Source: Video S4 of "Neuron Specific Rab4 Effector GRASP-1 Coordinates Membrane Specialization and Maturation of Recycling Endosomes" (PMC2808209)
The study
The authors use cultured rat hippocampal neurons, with some work in cell lines and brain slices, to ask what GRASP-1 (GRIP-associated protein-1) does in endosomal trafficking and at synapses.

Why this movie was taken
To follow GRASP-1 and Rab11, a small GTPase marking recycling endosomes, together in living neurons. Neurons from embryonic day 18 rats were transfected with GFP-Rab11 and mRFP-GRASP-1; no drug or knock-down is mentioned. Three panels show the same field: left, GFP-Rab11 (grey); middle, mRFP-GRASP-1 (grey); right, merge with Rab11 green and GRASP-1 red, so overlap looks yellow to orange. Imaging was by TIRF microscopy at 37°C, with the two colours taken alternately (near-simultaneously). The caption gives 1 frame per second, 3:22 (min:s) in total, played 30× sped up; the printed clock runs from 00:00 to 03:21. The file has about 129 frames, so spacing per file frame may differ. No scale bar is visible, and the part of the neuron shown is not stated.

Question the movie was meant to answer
How are the Rab11 and GRASP-1 signals arranged relative to each other, and how does each behave over time?

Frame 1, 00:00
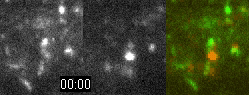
The neuron's recycling system is caught here close to its plasma membrane, since TIRF lights only about the lowest 100-200 nm of the cell. Internalised cargo, including AMPA receptors, passes from early endosomes into tubulo-vesicular recycling endosomes, and carriers return it to the surface. In its GTP-bound form, Rab11 sits on recycling membranes and recruits motors and tethers. GRASP-1 is a coiled-coil protein known to bind GRIP, an AMPA-receptor scaffold. The experiment asks whether it shares Rab11's membranes, occupies separate domains beside them, or meets them only in passing.

At the start, Rab11 marks a mixed population: compact spots, a chain of linked puncta, and elongated profiles that are probably tubules or carriers blurred by movement. GRASP-1 is concentrated on fewer structures. Its brightest cluster lies along the Rab11 chain, just beyond the brightest Rab11 spot and over much weaker Rab11 signal. Nearby, a smaller GRASP-1 spot caps a Rab11 punctum with partial overlap, while several Rab11 structures, including one rod and one bright spot, have little GRASP-1. This suggests adjoining domains or docked endosomes, but one frame cannot separate these from chance proximity, and alternating exposures could offset moving structures slightly.

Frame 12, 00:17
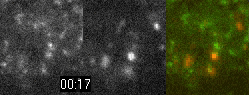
Rab11 membranes are remodelling within seconds, while the main GRASP-1 structure behaves more like a fixed site. The brightest Rab11 spot on the chain is lost by 00:03, yet weaker puncta along the same path persist and rearrange. The nearby Rab11 punctum stretches into a curved tubule by 00:06-00:09, then shortens and fades by 00:17, probably through retraction, carrier release or departure from the TIRF layer. A Rab11 rod is present only at 00:12-00:14 and does not visibly travel, so it may have dipped into the TIRF layer rather than been carried along it.

GRASP-1's largest cluster barely shifts, and Rab11 puncta keep changing beside it, with more overlap at 00:14. That makes chance proximity less likely there and fits a stationary endosome or tethering site contacted by mobile Rab11 membranes. By contrast, the small GRASP-1 cap is mobile: it almost vanishes at 00:03, is back by 00:04, and lies by the far tip of the stretching Rab11 tubule until about 00:09, then parts from it as the tubule shortens. A GRASP-1 domain drawn out with the tubule's end would fit, as would a separate endosome moving alongside. Another compact GRASP-1 spot brightens near the field's edge by 00:17, with little Rab11.

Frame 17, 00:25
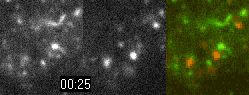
Rab11 membranes converge on the edge of the stationary GRASP-1 cluster and consolidate there. A Rab11 punctum beside the cluster brightens by 00:20. A separate short Rab11 profile becomes linked to it by a tubule at 00:22; the junction then brightens as the link thins, leaving a compact spot with a short tail at 00:25. That order fits docking or fusion, with membrane drawn into the spot, though a tubule entering the TIRF layer could look similar.

GRASP-1's core barely moves and loses its partial Rab11 overlap as the bright Rab11 spot settles against it. This favours adjoining domains or docked endosomes. A faint GRASP-1 extension reaches toward that spot; GFP bleed-through is an unlikely cause, since the bright Rab11 rod at 00:12-00:14 gave no such signal, so some GRASP-1 probably lies at the contact.

Elsewhere, a Rab11 spot at 00:19 elongates into a rod and then part of a curved tubule by 00:23, with little GRASP-1 along it. Tubulation, probably motor-driven, therefore needs no visible GRASP-1 enrichment. The GRASP-1 spot near the edge stays put, so it too looks stationary.

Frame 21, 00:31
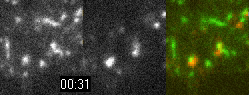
GRASP-1 and Rab11 membranes go from touching to partly overlapping at the main contact site. After 00:25 the GRASP-1 core dims and shifts toward the docked Rab11 spot; by 00:31 it is a two-lobed body, with its upper lobe over the Rab11 signal. Calling this cluster fixed was therefore too strong: it holds still for seconds, then moves and reshapes. Docked endosomes being drawn together or partly fusing would fit, as would GRASP-1 spreading onto Rab11 membrane. Rab11 also extends a tail from this site, with a punctum at its tip and little GRASP-1, so probably a tubule forms away from the shared region.

At the second large GRASP-1 cluster, diffuse Rab11 condenses into a bright spot overlapping it while GRASP-1 also brightens. That suggests recruitment to one endosome, or a shared endosome moving closer to the plasma membrane.

Elsewhere, the curved Rab11 tubule separates from its end punctum by 00:31, possibly by fission, and a new Rab11 rod appears at 00:30, both without clear GRASP-1.

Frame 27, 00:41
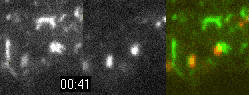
The main endosome is consolidating: its Rab11 membrane gathers into one compact body while a small piece leaves. The tail is still extended at 00:34-00:36, then draws in quickly. By 00:37 a Rab11 punctum lies beyond its shortened end, and it moves farther off by 00:41 without visible GRASP-1. This order fits tubule fission with release of a carrier and retraction of the rest, though the break itself is not resolved. GRASP-1 resolves from two lobes into one spot, overlaps the Rab11 core most at 00:36, then flanks the enlarged body with a shared border. Full merging therefore looks unlikely so far; GRASP-1 probably occupies a domain of this endosome or a docked neighbour.

At the second large GRASP-1 cluster, Rab11 fades from 00:33 while GRASP-1 persists, so their joint brightening was transient.

The upper Rab11 tubule bends into an arch without GRASP-1. The rod stays in place, making a tethered tubule likelier than a travelling carrier; a dim GRASP-1 spot now sits near its lower end.

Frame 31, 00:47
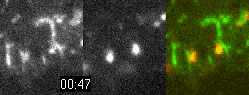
The Rab11 tubule network now reaches the main GRASP-1 endosome. The compact Rab11 body branches and starts to dim at 00:42, before any link exists, with one arm reaching toward the presumed released carrier. From 00:44 one limb of the arched tubule lengthens toward the body while a short stub rises from the body; a faint thread spans the gap at 00:45, and by 00:47 a continuous Rab11 process ends at the GRASP-1 spot. Motor-driven tubule growth from one or both sides, followed by docking or fusion, would fit, though only cargo or membrane transfer could show continuity. The body's consolidation was brief; membrane may be flowing into its branches or leaving the TIRF layer.

GRASP-1 barely moves, but overlaps the Rab11 spot at the tubule's base more fully, with little along the tubule itself. This weakens the earlier view of mere flanking and favours a GRASP-1-rich domain where Rab11 membranes meet.

At the second GRASP-1 cluster, Rab11 returns as a short tubule at 00:45, then gathers into a wedge by 00:47, supporting repeated contact. The presumed released carrier lingers nearby, so it has not travelled away.

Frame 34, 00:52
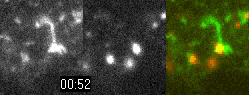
The Rab11 endosome at the GRASP-1 site gains signal again while its tubule stays attached, so the earlier dimming was a pause rather than dispersal. The branched base fills in by 00:50 and is a bright wedge by 00:52, as the tubule's lower stretch thins into it. Membrane flowing down the tubule and gathering at the base would explain this, although movement deeper into the TIRF layer could add brightness. A link lasting several seconds favours docking or fusion over a chance crossing. GRASP-1 covers only the tubule-joined half of the wedge, supporting a restricted domain on a larger Rab11 endosome.

A third GRASP-1 structure sharpens from a diffuse haze below the two clusters by 00:50, with little Rab11; it is probably an endosome nearing the plasma membrane. GRASP-1 compartments can therefore exist without visible Rab11 enrichment.

The Rab11 rod vanishes between 00:48 and 00:50, so any tethering was temporary, and the lingering presumed carrier is also gone by 00:48. Both may have moved deeper.

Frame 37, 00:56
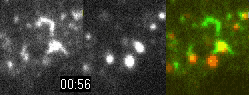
The neck joining the main Rab11 endosome to the arched tubule thins while GRASP-1 spreads across more of the endosome's central body. The tubule is continuous at 00:53; by 00:55-00:56 Rab11 in the stretch near its base falls to about half, yet stays above the surrounding signal. Membrane draining from a narrow neck, or the neck lifting out of the TIRF layer, would fit better than completed fission. The wedge meanwhile becomes a compact body with two short Rab11 arms. GRASP-1 enlarges and shifts into that body, no longer covering just one half, but stays sparse along the arms and arch. GRASP-1 therefore still favours the endosome body over its tubules.

The second cluster repeats this layout: by 00:55 Rab11 extends a short tubule whose base overlaps GRASP-1.

The third GRASP-1 structure brightens strongly by 00:55 without matching Rab11, supporting a GRASP-1-rich endosome nearing the plasma membrane, although local GRASP-1 recruitment is also possible.

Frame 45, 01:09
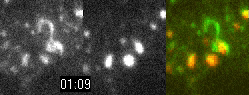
The main Rab11 endosome now bridges to the third GRASP-1 structure and appears to leave membrane there. Its arm on that side lengthens after 00:58 and by 01:01 reaches a Rab11 punctum overlapping the GRASP-1 spot. The link thins and bows by 01:04, is gone by 01:07, and at 01:09 a compact Rab11 spot remains, separated from the refilled main body, with about twice the Rab11 it had at 00:56. Tubule-mediated transfer followed by fission would explain this order. However, Rab11 there was already rising from 00:53, before the bridge, so a transient contact or movement within the TIRF layer remains possible. The third structure, previously GRASP-1-rich with little Rab11, now partly shares both markers.

The thin neck to the arched tubule refills from 00:58-01:00 and stays joined. GRASP-1 still holds to the body, barely moving and sparse along the tubules.

At the second cluster, Rab11 draws its tubule in by 01:04; by 01:09 both markers elongate together, suggesting one shared endosome.

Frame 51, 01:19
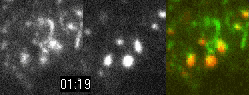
The main Rab11 endosome is remodelling into two joined parts: a compact GRASP-1-positive body and a tubular loop. The body stays broad until 01:14; by 01:15 its GRASP-1-poor side has become a thin loop, while the GRASP-1 side holds its place and the arch remains attached. Rapid tubulation could do this, as could fading of the membrane between the loop's edges as it lifts from the TIRF layer. By 01:19 Rab11 puncta run from the loop to the third GRASP-1 structure. This second bridge there makes repeated contact more likely than a single chance crossing, though cargo transfer remains untested.

Elsewhere, an elongated Rab11 profile appears at 01:17 and condenses by 01:19 over a small GRASP-1 spot already in place, which brightens too. Rab11 membrane arriving at a GRASP-1 endosome would fit, as would joint movement toward the plasma membrane. Another GRASP-1 spot, beside the loop, sharpens with little Rab11. A Rab11 rod appears at 01:12 and stays without GRASP-1, again separating tubules from GRASP-1-rich bodies.

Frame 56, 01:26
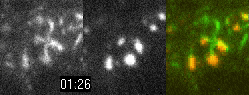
The Rab11 tubules reorganise into a branched junction linking three GRASP-1 structures. The loop is still clear at 01:20. By 01:22 its upper part has straightened into an arm reaching the small GRASP-1 spot beside it, while its lower part fills in as a second arm, strengthening the link to the third structure. By 01:25-01:26 Rab11 runs from one junction to that spot, the main body and the third structure, with the arch faintly attached. Tubule sliding with docking or fusion would fit, though crossing tubules in the TIRF layer could look the same. GRASP-1 bodies sit at the ends while the arms carry little, supporting GRASP-1-rich nodes joined by mobile Rab11 membrane.

The second cluster elongates in both markers, with a GRASP-1-poor Rab11 tip at 01:25, so one endosome is probably tubulating. At the small upper GRASP-1 spot, Rab11 fades by 01:26 while GRASP-1 persists; loss from the TIRF layer alone would probably dim both.

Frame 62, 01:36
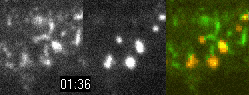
The branched Rab11 junction comes apart while its GRASP-1 bodies stay almost in place, so the tubular links are shorter-lived than the nodes. The arm to the third structure has a gap at its junction end by 01:30 and remains a short stub, while Rab11 at the main body condenses from an elongated arm into a bright, compact mass lying largely over GRASP-1. Tubule fission with membrane drawn back into the body would fit, though a thin neck lifting from the TIRF layer remains possible.

The arm to the small GRASP-1 spot weakens at 01:30-01:33, then runs continuously into the arch at 01:34-01:36, just clear of the main body. That return suggests a thin or lifted tubule rather than complete severing, and GRASP-1 stays at its end.

At the second cluster, Rab11 becomes more diffuse by 01:36 as GRASP-1 tilts into two lobes. The GRASP-1-free Rab11 rod bends and straightens without leaving, so it is probably tethered.

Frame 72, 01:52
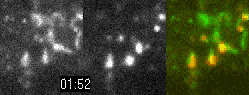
The main endosome grows a new Rab11 tubule from its far side while its GRASP-1-rich body stays put. The compact Rab11 mass elongates by 01:41 and sends out a tapering tail that lengthens over about three seconds to 01:44 and persists to 01:52. Rapid motor pulling followed by a stable hold would fit. GRASP-1 remains on the body, with only a faint extension on that side, so tubules need not wholly exclude it. The arch meets the opposite side again at 01:42, thins at 01:44 and is back by 01:45; its arm to the small GRASP-1 spot comes and goes too, supporting thin, moving links.

The Rab11 rod no longer stands apart from GRASP-1: by 01:52 a curved Rab11 process runs from its upper end past a GRASP-1 spot to the brighter shared spot at the field's edge. This suggests another GRASP-1 node contacted by a tubule.

At the second cluster, Rab11 lies mainly over GRASP-1's upper lobe at 01:41, then both straighten together by 01:47, favouring domains on one endosome. Faint material carrying both markers appears below it at 01:52, perhaps nearing the plasma membrane.

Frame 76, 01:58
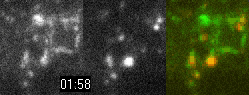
The main GRASP-1 endosome loses its body while its Rab11 tubule outlasts it. Rab11 at the body is already weaker at 01:53, when GRASP-1 is still strong; by 01:55 only a faint GRASP-1 remnant is left, and by 01:56 almost none. The body may have moved deeper than the TIRF layer, leaving its tubule near the plasma membrane, or GRASP-1 may have dissociated. The remnant lies slightly toward the third structure, which holds its signal and enlarges a little, so transfer there is possible but unproven; neighbouring signals argue against general bleaching. The GRASP-1 nodes are therefore longer-lived than many links, but not permanent.

On the arch, diffuse Rab11 condenses into a bright GRASP-1-poor spot by 01:55, so compact Rab11 bodies do not all carry GRASP-1.

Below the second cluster, the faint material sharpens at 01:53 into a GRASP-1 spot with weaker Rab11, probably an endosome nearing the plasma membrane. By 01:58 its GRASP-1 has dimmed, as has the second cluster's, while a Rab11 punctum overlaps it.

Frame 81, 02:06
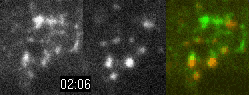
GRASP-1 returns beside the surviving Rab11 tubule, close to where the main body was lost. A faint GRASP-1 trace lies between there and the third structure at 01:59, becomes a short rod by 02:01 and shrinks to a compact spot by 02:06, over a Rab11 punctum. The 01:58 loss may therefore have been temporary: an endosome re-entering the TIRF layer would fit, as would GRASP-1 delivered from the third structure. Meanwhile the tubule breaks up, its far stretch joining the Rab11 rod as a hook, with a gap before the punctum by 02:04.

The paired GRASP-1 spots at the field's edge merge into one elongated body by 01:59. A Rab11 process from the bright arch spot already spans to them at 01:58-01:59; it then shortens, losing its outer third by 02:01-02:03, and the GRASP-1 body moves inward with its end. Docking to a retracting tubule would explain this, showing that GRASP-1 nodes can travel. At the second cluster both markers brighten, Rab11 mainly at the upper end.

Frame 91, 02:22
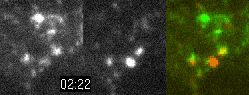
The main endosome re-forms as a node carrying both markers. Rab11 at the returned GRASP-1 spot has strengthened by 02:09-02:10 and GRASP-1 clearly by 02:14-02:17, with close overlap kept to 02:22. An endosome settling back toward the plasma membrane would raise both, so the 01:58 loss was more likely temporary than dispersal, though renewed delivery of both is possible. The third structure goes the other way: GRASP-1 stays strong while its adjoining Rab11 fades to a diffuse remnant, so Rab11 association there is reversible.

The edge GRASP-1 body fades to haze by 02:10-02:14 while the neighbouring Rab11 tubule persists, making their docking brief. The arch's bright Rab11 spot rounds up, and another condenses between it and the main endosome by 02:22, both without clear GRASP-1, again showing compact Rab11 bodies of two kinds.

The Rab11 hook breaks into puncta by 02:09; a GRASP-1 spot appears among them, then dims by 02:14. At the second cluster GRASP-1 weakens, and the spot below it nearly disappears.

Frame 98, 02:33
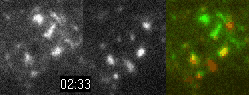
The third structure, for a long time the most stable GRASP-1 body, now loses its compact form. GRASP-1 is bright and rounded to 02:25, then by 02:28 abruptly dims and stretches into a tilted patch that persists to 02:33 with little Rab11. An endosome tubulating or partly leaving the TIRF layer would fit, as would GRASP-1 dissociating. The neighbouring main endosome keeps both markers in close overlap, arguing against general bleaching; the patch also draws away from it, giving no sign of transfer.

The Rab11 body between the arch and main endosome, compact at 02:29, extends toward the arch by 02:31 and shortens into a rod by 02:33. A faint GRASP-1 spot marks its near end, so calling it GRASP-1-free was too simple.

The hazy GRASP-1 structure near the arch's far branch becomes compact by 02:31, so its earlier fading was probably reversible. Below the second cluster, GRASP-1 sharpens and overlaps a Rab11 punctum by 02:28; a second punctum beside it is gone by 02:31, suggesting brief contact.

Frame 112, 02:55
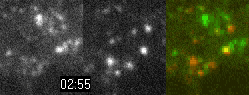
The main endosome reconnects to the Rab11 tubule network through a new process while its GRASP-1 stays put. Until 02:44 it is a compact body carrying both markers, with a separate, reshaping Rab11 tubule nearby. Rab11 then elongates, reaches toward that tubule by 02:51, and by 02:55 forms a beaded chain running to it. Motor-driven tubulation followed by docking or fusion would fit, though tubules settling side by side in the TIRF layer could look similar. GRASP-1 covers only the body end, again favouring a node with GRASP-1-poor tubules.

At the second cluster, Rab11 peaks over GRASP-1 at 02:36, shrinks to its upper edge by 02:40 and is diffuse by 02:44. GRASP-1 persists and is bright at 02:47, so loss from the TIRF layer alone is unlikely; Rab11 membrane probably leaves a lasting GRASP-1 structure. Likewise, the Rab11 rod near the arch disperses by 02:40-02:44 while its GRASP-1 spot remains.

The third GRASP-1 structure dims, then becomes compact by 02:55, so its loss of form was reversible.

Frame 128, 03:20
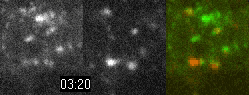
The main endosome's two markers part company in stages. GRASP-1 falls by about half between 02:56 and 02:59, while the Rab11 chain is strong and Rab11 on the body drops only about a quarter. GRASP-1 partly recovers by 03:07 as the chain withdraws from the body. Both then dim together to 03:12, when the chain is nearly gone, as lifting from the TIRF layer or fission and retraction would allow. Afterwards Rab11 partly recovers while GRASP-1 fades to a trace by 03:20, so GRASP-1 probably dissociates or leaves on separate membrane.

The third GRASP-1 structure behaves oppositely: it doubles in brightness to a peak at 03:04 with weak Rab11, then halves by 03:07. The second cluster likewise keeps bright GRASP-1 with only patchy Rab11 beside it.

At a small GRASP-1 spot nearer the second cluster, Rab11 arrives by 02:59, overlaps at 03:03 and elongates, then GRASP-1 fades, leaving a Rab11 rod by 03:20. Endosome maturation is one possible cause. A Rab11 rod forms again over the stable GRASP-1 spot near the arch, so that association is renewable. The arch's bright Rab11 body keeps reshaping without clear GRASP-1.

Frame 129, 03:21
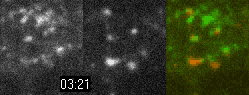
GRASP-1 returns to the Rab11 rod near the second cluster, where only a faint trace remained at 03:20, and sits along one side of it. Rab11 hardly moves and does not brighten, so GRASP-1 rebinding, or a GRASP-1 domain tilting back into the TIRF layer, fits better than the whole endosome rising. The earlier fading there was therefore reversible, which weakens endosome maturation as its cause.

The Rab11 tubular system keeps remodelling around these nodes. The arch's compact Rab11 body spreads into a dimmer, irregular patch, and a short Rab11 rod appears beside the uppermost GRASP-1 spot with almost no GRASP-1 along it; it may be a fast carrier or a tubule coming up from deeper. The second GRASP-1 cluster stretches slightly, with little Rab11.

The movie ends with GRASP-1 on relatively lasting structures, which more mobile Rab11 membranes repeatedly join and leave. Whether cargo passes between them is not shown.

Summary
Recycling endosomes sort internalised cargo and send it back to the cell surface, partly through tubules and carriers. In this movie Rab11 membranes form a restless network of spots, rods and tubules, while GRASP-1 concentrates on fewer, compact bodies that are steadier over seconds. From 00:20 to 00:31 Rab11 membrane gathers at the main GRASP-1 body, passing from contact to partial overlap. An arched Rab11 tubule joins this body by 00:47. Rab11 bridges then reach a third, GRASP-1-rich structure at 01:01 and again around 01:19, and by 01:26 a branched junction links three GRASP-1 bodies. The junction comes apart by 01:36, while the bodies stay almost in place. GRASP-1 bodies also change: the main one disappears by 01:56-01:58, a spot returns close by at 02:01-02:06, and it carries both markers again by 02:14-02:22. It grows another Rab11 tubule around 02:55, then loses the tubule and most GRASP-1 by 03:20, while the third structure brightens and dims again around 03:04. The system probably works as GRASP-1-rich nodes repeatedly joined by Rab11 tubules.

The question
The movie answers the question partly. GRASP-1 and Rab11 overlap in part, and the extent keeps changing. About three quarters of GRASP-1 spots have Rab11 at or beside them, against about a quarter at shifted positions; only about 40% of Rab11 spots have GRASP-1, against about 15%. They lie side by side at 00:00 and 00:25, share the base of a tubule at 00:47, meet at several nodes at 01:26 and overlap closely from 02:14 to 02:22. Rab11 tubules carry little GRASP-1, and some GRASP-1 bodies have little Rab11 (00:50, 02:33). GRASP-1 is steadier in the short term: after about 6 s, 50-60% of its spots are still found in place, against under 40% for Rab11. By 30 s this difference has gone (about 20% each), so the few bodies that hold position for longer are exceptions, and GRASP-1 too can move, fade and return. TIRF cannot tell one endosome with separate domains from docked neighbours, or fission from a lifted tubule. Cargo transfer and what GRASP-1 does are not tested.

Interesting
1. GRASP-1 stays on endosome bodies and is sparse along Rab11 tubules (00:47, 01:26, 02:55). A membrane domain may retain it; in the same study's Rab4 movie GRASP-1 and Rab4 overlap almost completely on stable bodies, so a Rab4-rich domain is one guess. I am fairly sure of the pattern, less of the cause, as thin tubules could hold too little GRASP-1 to detect. Three-colour super-resolution imaging with Rab4 and a general membrane marker would test it.

2. Either marker can fade while the other persists: Rab11 at the second cluster (02:36-02:47), mainly GRASP-1 at the main endosome (02:56-02:59 and 03:12-03:20). They may exchange independently. Confidence is moderate, because depth changes confuse single events. Photobleaching single endosomes, with paired TIRF and widefield imaging, would help.

3. Rab11 tubules return to the same GRASP-1 bodies, notably the third structure (01:01, 01:19-01:26). GRASP-1 may mark tethering sites, but confidence is low with so few events. Photoactivated transferrin receptor would test transfer; GRASP-1 knock-down and randomised-position controls would test tethering.

